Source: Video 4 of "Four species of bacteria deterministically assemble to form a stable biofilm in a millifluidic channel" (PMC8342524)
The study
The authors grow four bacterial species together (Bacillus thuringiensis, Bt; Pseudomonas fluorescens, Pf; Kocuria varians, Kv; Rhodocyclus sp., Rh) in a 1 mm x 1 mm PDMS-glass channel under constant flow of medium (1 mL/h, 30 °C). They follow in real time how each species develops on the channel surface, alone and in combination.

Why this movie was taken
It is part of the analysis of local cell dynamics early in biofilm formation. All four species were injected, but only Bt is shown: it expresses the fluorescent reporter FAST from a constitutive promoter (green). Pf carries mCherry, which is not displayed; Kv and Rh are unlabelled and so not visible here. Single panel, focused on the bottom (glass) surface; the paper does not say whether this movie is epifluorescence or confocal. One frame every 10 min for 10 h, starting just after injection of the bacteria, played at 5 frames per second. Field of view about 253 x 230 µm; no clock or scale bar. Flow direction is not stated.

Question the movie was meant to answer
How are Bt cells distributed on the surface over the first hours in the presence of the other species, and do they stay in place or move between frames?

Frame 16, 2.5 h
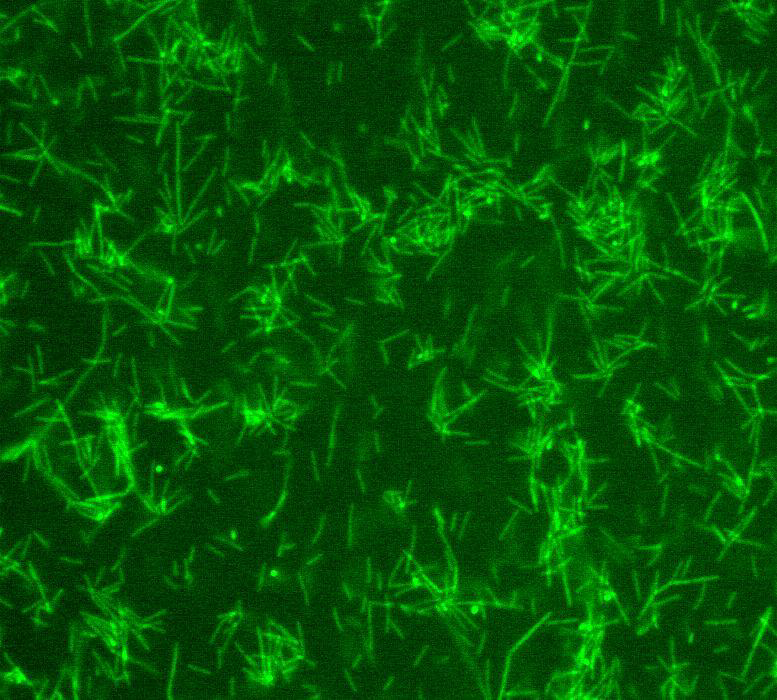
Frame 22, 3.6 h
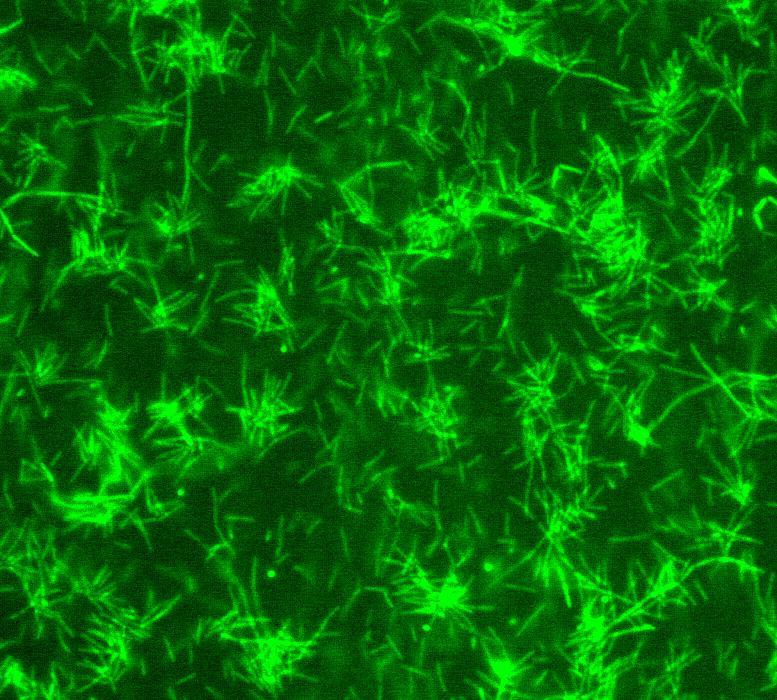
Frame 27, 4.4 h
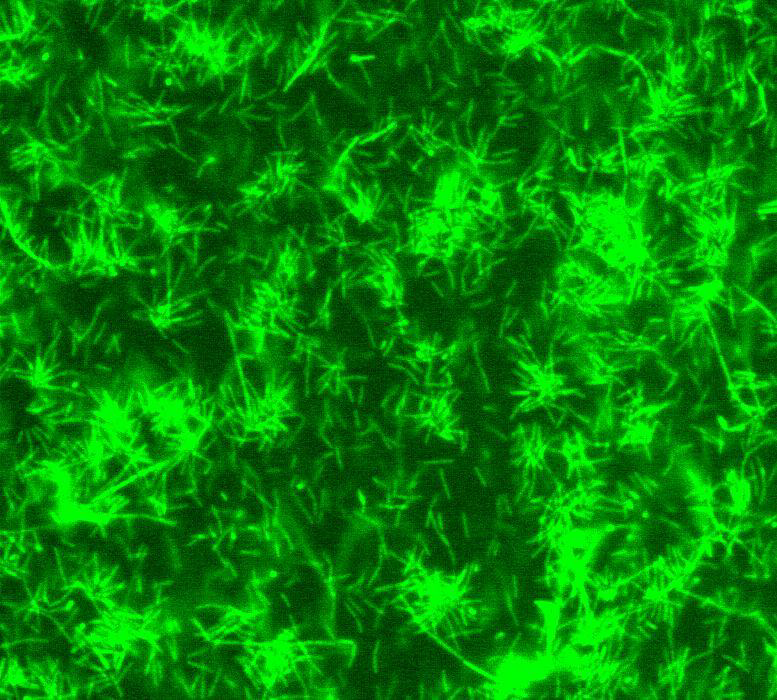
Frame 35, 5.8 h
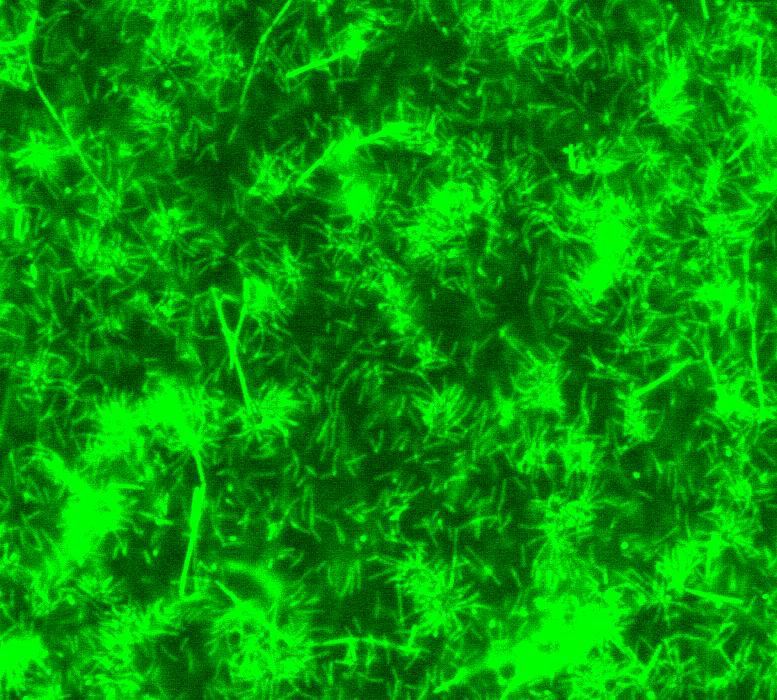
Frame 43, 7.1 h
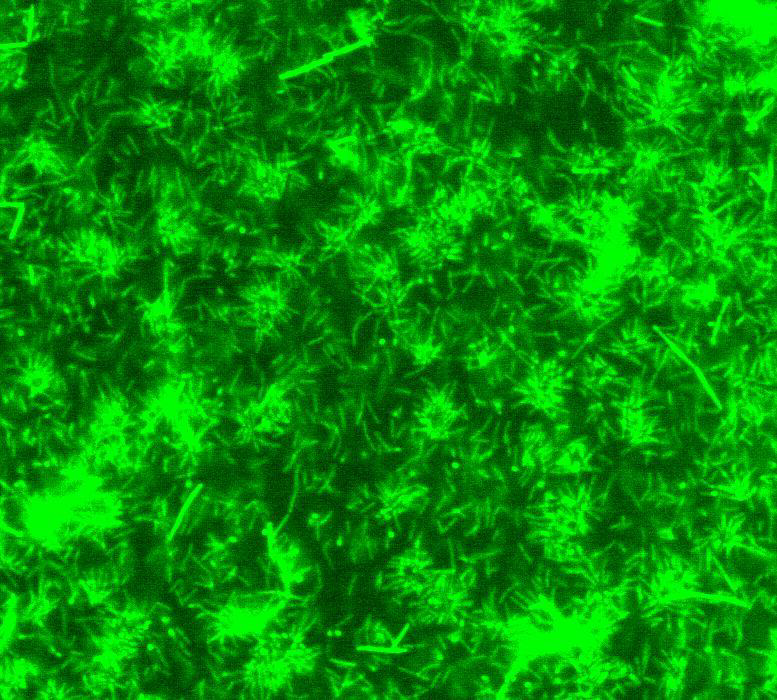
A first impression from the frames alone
Asters keep a nearly constant size of about one or two rod lengths for hours, as if they shed daughters. The frames show several asters staying at roughly 20-30 µm while their rods rearrange, although early Bt multiplies about three- to fourfold in 1.4 h. Rods mostly point outward, as expected if one pole is held. Inference: the core may hold only cells that touch it by a pole, so daughters formed at the outer end are released. Asters would then be fixed sources of mobile Bt rather than growing microcolonies. Equal loss to flow, or exchange with free cells without division, could give the same steady size.

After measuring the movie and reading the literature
Star-shaped Bt clusters fill, then level off
Star-shaped clusters of Bacillus thuringiensis around Kocuria gained signal in 48 of 50 cases up to about 5 h and then, on average but not one by one, stayed the same size; whether they shed daughter cells was not tested and cannot be at 10 min per frame.

What was not tested comes first: no measurement here shows a daughter leaving an aster. That needs marked cells or imaging every few seconds, and this movie has one frame every 10 min.

The asters are real and already explained. All 52 picked early are fixed sites in the sense that 96-100% are detected in each later window. Rods point outward in 46 of 47, with a metric that recovers implanted stars. The paper says Bt binds Kocuria clusters fixed to the glass and shows one. In Video 1, Bt signal at dark Kocuria spots exceeds the random 95th percentile at 74 of 94. Bt alone makes no fixed asters.

Constant size is partly right. Signal above background rises in 48 of 50 asters up to about 5 h, a median of threefold. Half-height radius widens in 41 of 50 by about 6 h, but this radius is sensitive to clipped pixels. RMS radius, which weights the outer part but responds weakly, rises only about 7% over the movie. The safest statement is that asters fill strongly and spread outward modestly. Video 1, unclipped in its first hours, widens in 79 of 94 over the same period.

From about 6 to 10 h the median ratio is 1.03, but only 27 of 50 stay within 15%; 13 grow and 10 shrink. Levelling belongs to the group, not to each aster, and in Video 1 a slight rise continues (ratio 1.08).

For the mechanism the evidence cuts both ways. Asters gain cells while Bt expands, so they do not release everything they make. Their late levelling coincides with a falling field mean, so slower growth or loss to flow would suffice, though the paper's Bt curves peak somewhat later. Modest spread despite threefold filling, and faster turnover at the rim than in the core, are compatible with release at the outer end or plain exchange. No halo of released cells is seen around 13 asters, a weak negative. A Kocuria core that widens in 82 of 94 spots while rods shorten is a further, inferred reason why radius might hold.

The nearest paper is the source itself. What is left is a measured time course of aster filling and size in one movie, partly repeated in another; the shedding idea remains open.

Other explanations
1. Daughters released at the outer end (about 20% as a material contributor). For: outward rods in 46 of 47, quicker turnover at the rim than the core (0.49-0.70 vs 0.79, frames 13-19), and outer reach by RMS changing little while signal triples. Against: asters gain signal in 48 of 50; profiles of 13 asters reach background by about 11-13 µm with no halo or up/down asymmetry. Fast-leaving cells would leave no halo, so release is not excluded.
2. Exchange with free cells without division: fits the same turnover; not separable from 1 here.
3. Slower growth or loss to flow: fits the late levelling with the falling field mean and the paper's oxygen limitation from about 5 h (Fig 4). Against: the paper's FAST curves peak later, about 7-9 h, so growth need not have stopped at 6 h; net signal cannot separate growth from loss.
4. Clipping: can produce up to about 30% apparent widening. It is not the whole effect: clipping is about 1% in frames 56-60, and Video 1 widens early with none.
5. Anchor widening offset by rod shortening: dark core 1.4 to 2.1 µm, wider in 82 of 94 (Video 1); rods shorten in Video 4. Against: the core is near the resolution limit, data come from two movies, and a central dip in Video 4 was not significant (p=0.22).

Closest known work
Nearest: PMC8342524 (source, opened): same asters, Kv anchor, stable core, mobile surroundings. Left as new: size and signal of asters over time.
PMC9568603 (opened, passages): Caulobacter mother held by one pole releases swarmer daughters; the proposed mechanism, seen directly, in a specialised asymmetric cycle.
PMC4641667 (opened, passages): Phaeobacter rosettes by polar attachment; similar shape, one species, no Kv anchor.
PMC8650569 (opened, passages): sister four-species biofilm with B. cereus; thiocillin acts against Kv; no asters in passages read.
PMC5856753 and PMC9446765 (abstract openings only): polar adhesion in microcolonies; dental corncobs.

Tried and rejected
My first report read half-height widening as outward growth; the clipping test and RMS radius narrowed this. It also treated the plateau as a property of each aster; only 27 of 50 hold within 15%. RMS was dismissed there for lack of a control; now controlled and it argues for near-constant reach. Gradient orientation was biased by disc edges, replaced by ridge orientation; at 2-4 µm ridge order turns negative late, so the core is not radial. Thresholded rod lengths fragmented rods, replaced by tracing; in frame 1 tracing picked up noise (median 3.0 µm), so frame 1 is not used. Video 5 has more blob peaks above threshold (96-107) than Video 4 (50-57) in a larger frame; only pattern memory separates them. No directional halo. Eight searches found no report of this case.

